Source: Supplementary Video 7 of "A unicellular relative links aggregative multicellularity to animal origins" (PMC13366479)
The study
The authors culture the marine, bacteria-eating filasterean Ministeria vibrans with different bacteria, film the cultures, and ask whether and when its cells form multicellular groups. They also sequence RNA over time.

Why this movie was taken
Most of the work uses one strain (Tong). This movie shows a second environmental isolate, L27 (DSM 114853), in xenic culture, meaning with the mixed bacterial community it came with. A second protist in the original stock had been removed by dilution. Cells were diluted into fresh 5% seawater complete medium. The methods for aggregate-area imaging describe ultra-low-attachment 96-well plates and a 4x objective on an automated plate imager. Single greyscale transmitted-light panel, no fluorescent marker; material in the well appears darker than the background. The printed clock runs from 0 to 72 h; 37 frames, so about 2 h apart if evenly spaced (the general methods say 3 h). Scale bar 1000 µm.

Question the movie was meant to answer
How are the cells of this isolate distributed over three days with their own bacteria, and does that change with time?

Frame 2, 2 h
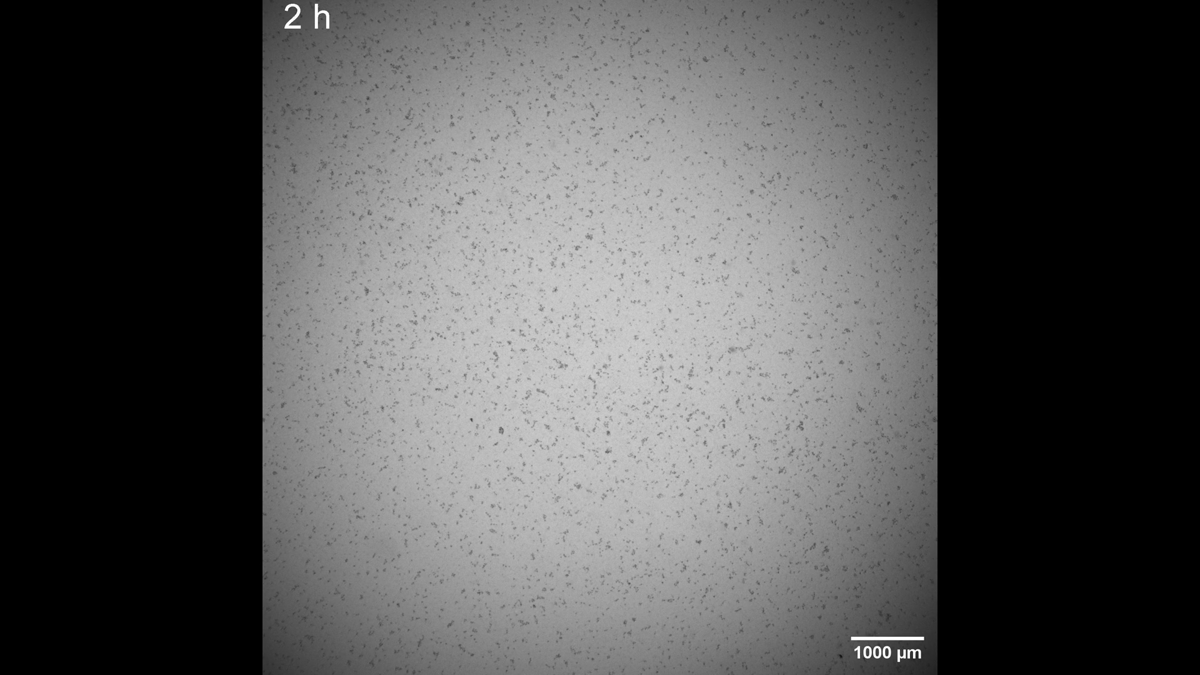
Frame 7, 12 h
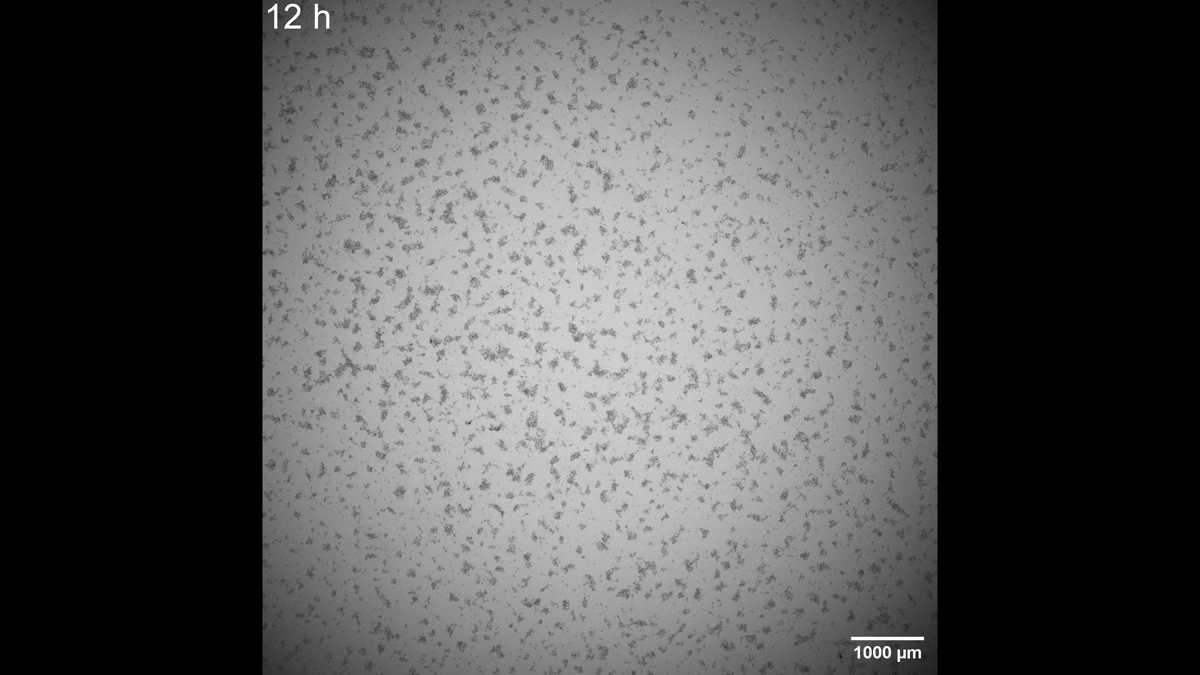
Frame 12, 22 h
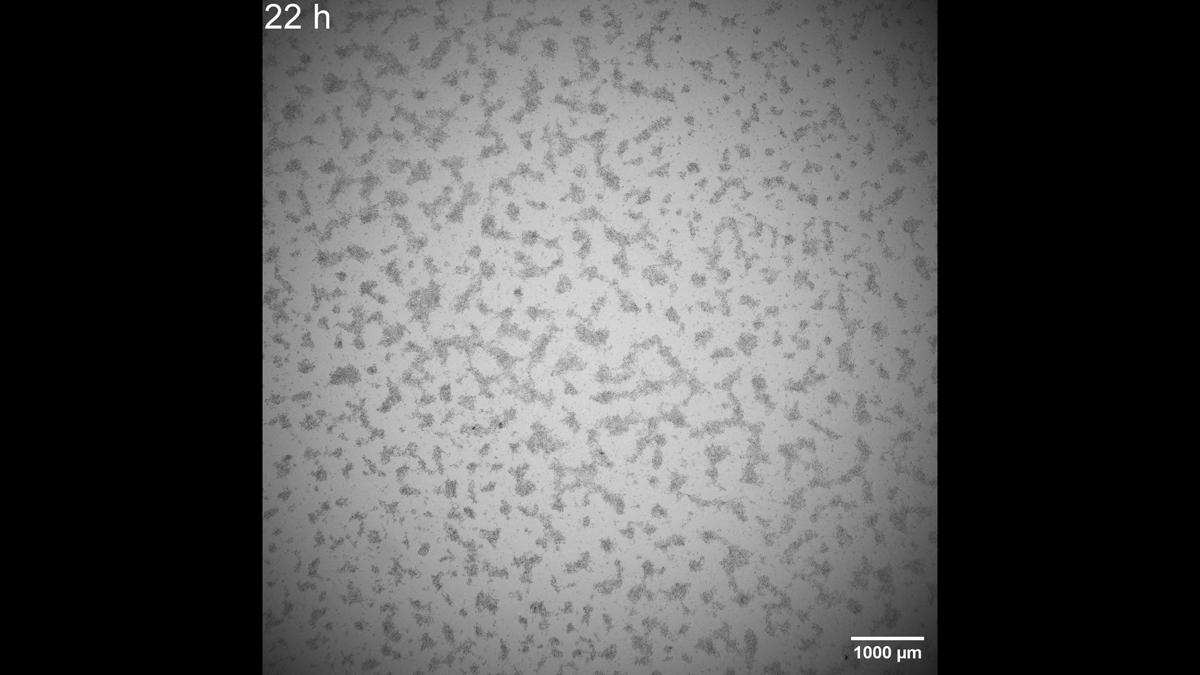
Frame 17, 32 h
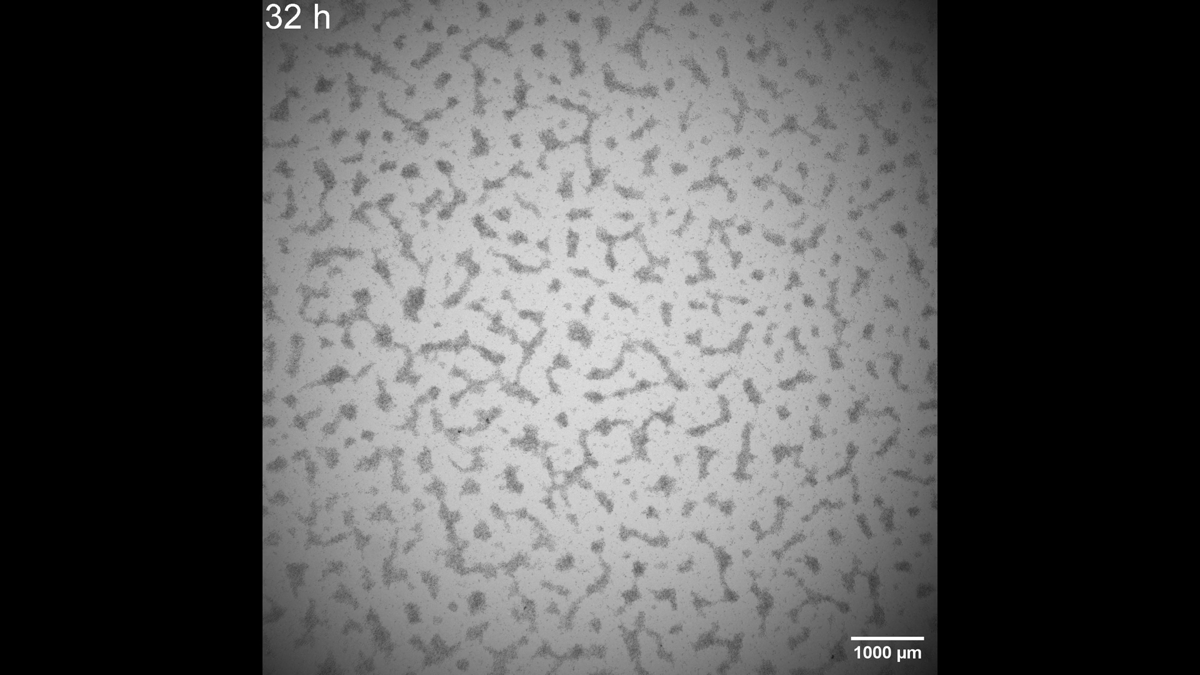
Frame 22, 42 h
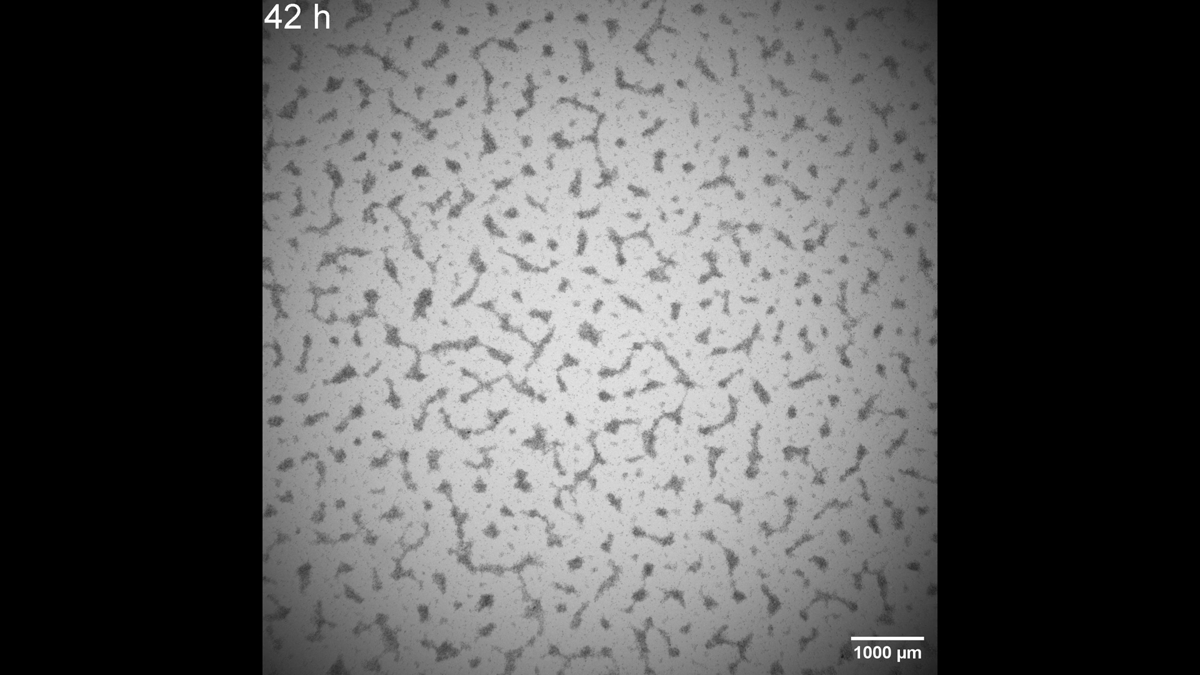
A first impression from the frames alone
Groups go through a reversible cycle: compact clusters, then a spread pale sheet, then re-condensation in place. Frames: grainy clusters at 12 h widen into pale linked patches by 22-24 h, then narrow and darken from about 28 h to 40 h. Their positions hardly change. Inference: simple accretion or settling should not widen groups and then draw them in again, so cell-cell or cell-substrate adhesion, or cell contractility, may switch around 24-28 h. The switch could follow prey depletion or a change in bacterial community. Contraction of a bacterial matrix could look the same.

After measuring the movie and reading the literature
Protist groups merge, spread, then tighten in place
In this one well the cell groups first merge into broad pale patches by about 24 h, and then nearly all patches (168 or so of 170 measured) shrink and darken where they lie over the next 20 h, a late tightening and not a return to the earlier state.

What could not be tested comes first. There is one well, no bacteria-only control, no z-stack and no inhibitor, so the cause is open. Fig. 6i, which plots area for this culture, could not be opened.

In its first day the L27 culture builds groups by merging. Between 12 and 24 h objects fall from 520 to 222 and their median area triples, while density inside drops from 0.094 to 0.085. The groups do not stay put: the 12 h pattern correlates 0.44 with 24 h and 0.29 with 40 h. The first reader's cycle, in which compact groups spread and return in place, is wrong for its first half, and 40 h does not restore 12 h.

The second half is right. From about 26 h the patches hold position and tighten. Covered area goes from 0.276 at 22 h to 0.157 at 48 h while inside density rises from 0.084 to 0.155. In fixed territories about 153 of 162 groups shrink, and with a second background about 168 of 170 both shrink and darken, to 0.61 of the earlier half-maximum area. Signal is kept or rises by 11-19%. Matched groups shorten on both axes with centroids moving 1.5 px. The change spans about 20 h, half-time 33.5 h, so it is not a sharp switch.

Some measures weaken this. Fixed thresholds show a smaller fall, and a rise at the highest one. Radius of gyration shows no widening, and flow inside groups converges only from about 28-32 h. Slight softening of focus near 26-28 h is possible, but the grain kept at 24 h rules out the blur needed to explain the area.

Other movies help little. L27 with one bacterium tightens by 11% in about 64 of 65 groups at 60-72 h; Tong does so in about 1 of 39. The 60-day Tong movie fades instead. The aphidicolin movie loses area and gains some density while merging, and was not tested per group.

I had linked tightening to slowing growth. In the xenic well, whole-field signal rises faster at its onset than before, so I drop that. Brightness of the medium shows no step at 24-28 h. Cells pulling together, piling up or shrinking, or a contracting bacterial matrix, would look alike here.

The source text read does not describe the tightening. The nearest known result is contractile control of packing in Capsaspora aggregates, with filopodial retraction as a possible means. What remains is a modest new case of aggregate maturation.

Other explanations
Focus change as main cause (0.1). For: blurring the 40 h frame by 4 px copies the 24 h area (0.255) and OD (0.087); unregistered texture is lowest at 26-28 h both inside (fine 0.0191-0.0199, middle 0.0096) and outside groups (0.0069-0.0070), so slight softening then is possible. Against: texture inside groups at 24 h (0.0208) is close to 40 h (0.0223) and about 3x outside (0.0071), which a 4-px blur would erase; best correlation of blurred 40 h with 24 h is only 0.77. The apparent 24-26 h texture step in a check is an interpolation effect; raw frames show none (0.0208, 0.0199). 
Threshold or baseline effect as whole cause (0.07). For: fixed thresholds shrink or reverse the effect, and a 10th-percentile baseline may understate signal when patches fill their territory. Against: two backgrounds, half-maximum areas and matched axes agree. 
Cell shrinkage, death or marginal cell loss (0.15): loss should lower integrated signal, which rises; but OD here is scattering, not mass, so smaller, more refractile cells remain possible. 
Bacterial matrix contracting, or marginal bacteria eaten (0.2): at least 14 bacteria in this culture and putative biofilm inside M. vibrans aggregates; not separable here. 
Prey depletion as trigger: brightness rises smoothly (195 to 228 from 4 to 72 h) without a step at 24-28 h; exposure undocumented. No support, not excluded.

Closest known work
Nearest opened, in passages: PMC10959527, Capsaspora aggregate packing density depends on actomyosin contractility under Hippo kinases. Same: loose versus dense groups in a filasterean. Differs: mutants and drugs, not an untreated time course. PMC13171883 (opened in passages): Capsaspora aggregates by retraction of linked filopodia in seconds to minutes, with later maturation possibly including further retraction; differs in lipid trigger and speed. PMC13366479 (source, opened): same well and an area curve; text read does not describe tightening. What is left as new: the untreated, day-long, in-place tightening of M. vibrans L27 groups after a thin stage, seen in one well with a weak echo in a second. Not opened: PMC9170242, PMC3870316, PMC11285874, PMC8514103 (search hits only).

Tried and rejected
Slowing growth as trigger: contradicted by faster signal rise at 24-32 h than 16-24 h. Fixed OD thresholds: smaller fall, or rise at 0.08. Radius of gyration: steady fall from 12 h, no widening, because neighbours merge. Background-speck width as focus gauge: unreliable through interpolation and growing small clusters. Edge width: mostly undefined. Travelling or edge-led trigger: no x or y trend, weak radial trend only. Aphidicolin movie as a negative control: withdrawn, not tested per group.

